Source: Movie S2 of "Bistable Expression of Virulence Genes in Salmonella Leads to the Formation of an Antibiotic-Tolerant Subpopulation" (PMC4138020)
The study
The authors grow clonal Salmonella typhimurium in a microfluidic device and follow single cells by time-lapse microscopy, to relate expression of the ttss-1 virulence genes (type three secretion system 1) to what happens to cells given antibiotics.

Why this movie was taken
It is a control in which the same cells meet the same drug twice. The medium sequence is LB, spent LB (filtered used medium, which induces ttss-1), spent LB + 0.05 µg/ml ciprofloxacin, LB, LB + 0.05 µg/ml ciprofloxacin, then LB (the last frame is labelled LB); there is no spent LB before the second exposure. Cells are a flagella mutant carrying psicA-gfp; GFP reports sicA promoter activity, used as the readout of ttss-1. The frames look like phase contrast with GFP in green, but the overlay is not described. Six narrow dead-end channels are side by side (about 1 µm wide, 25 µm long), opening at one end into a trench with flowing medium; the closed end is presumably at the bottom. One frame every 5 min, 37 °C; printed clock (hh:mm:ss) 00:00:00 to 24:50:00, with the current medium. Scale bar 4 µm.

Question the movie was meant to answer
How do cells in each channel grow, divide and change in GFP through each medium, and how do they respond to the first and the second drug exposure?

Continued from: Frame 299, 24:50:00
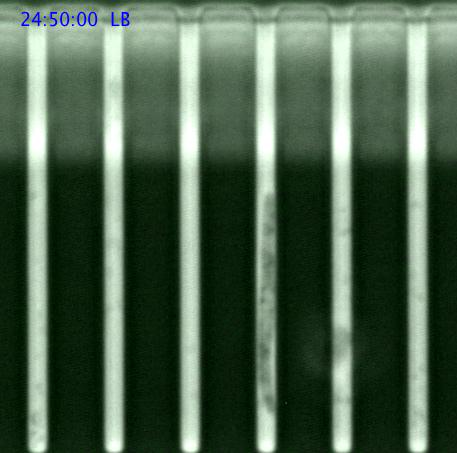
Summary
Each dead-end channel holds a lineage whose growth pushes outer relatives into the trench. In LB (to 02:30), the cells doubled about every 23–26 minutes and showed no clear *sicA* reporter signal. Spent LB halted growth for about 15 minutes; it then resumed with doubling near 40 to 45 minutes and smaller cells. From about 04:20–04:40, one contiguous block in the fourth channel expressed the reporter. First-channel cells followed from about 06:20, after ciprofloxacin had arrived at 05:45.

By 07:15, cells without clear signal elongated without dividing, probably because DNA damage triggered SOS. Most expressing cells stayed short. After LB returned (by 08:25), the filaments were lost, several apparently by lysis. Expressing cells also varied: one first-channel cell lysed by 08:35, while the fourth-channel block elongated. One of its cells divided by 09:30, but its descendants were pushed out; the innermost became a filament, divided by 10:05 and repopulated the channel with cells lacking clear signal.

Under drug again from 19:30, these descendants filamented, the last reaching about 16 µm. After LB returned (by 22:10), none regrew. The last filament appeared to rupture at about 23:45, and only a ragged remnant persisted to 24:50.

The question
The movie answers partly. It clearly shows the growth and division responses: cycling in LB (00:00–02:25), a brief standstill and then smaller cells in spent LB (02:30–03:25), patchy reporter induction (05:40), and drug filamentation (07:15–08:20). After the first exposure, only the fourth channel visibly regrew, from its *sicA*-positive block (08:45–11:55). In the study's companion single-exposure movie, the two channels holding bright expressing blocks under drug were likewise the ones that visibly regrew. Here the reporter-low descendants filamented under the second exposure (21:25) and left no visible survivor (24:35–24:50). This fits temporary tolerance and argues against heritable resistance.

It cannot show that ttss-1 caused survival: slow growth accompanied expression, LB preceded the second exposure, only one lineage was retested, and several filaments left with unknown fates.

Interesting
1. The recovering innermost filament divided unequally by 10:05, and its roughly 3.3 µm inner part founded the new lineage. Asymmetric division may release a cell with an intact chromosome from a damaged filament; *E. coli* persisters recovering from ofloxacin also filament before septating [PMC6414640]. I am sure of the division, unsure of the explanation. Labelling nucleoids, FtsZ and an SOS reporter would test it.

2. The first channel's expressing cells switched on only around 06:20, about half an hour after the drug label, and none regrew; one stayed near 2 µm with its GFP until about 13:15, then probably lysed. Protection may require the expressing state before drug arrives, and a short, GFP-retaining cell need not be viable. I am fairly sure of the fates; the timing idea rests on two lineages. Slow growth need not be the key: in *E. coli*, traced ciprofloxacin persisters were growing before treatment [PMC12074638]. Varying the spent-LB time before drug, with a viability dye, would test it.

3. Expression appeared almost together in about four adjacent cells of one channel, which then multiplied, suggesting that daughters inherit the ttss-1 state. I am moderately sure, because a shared local condition or inherited GFP could mimic this. Lineage tracking with an unstable GFP reporter would separate continued promoter activity from inherited protein.

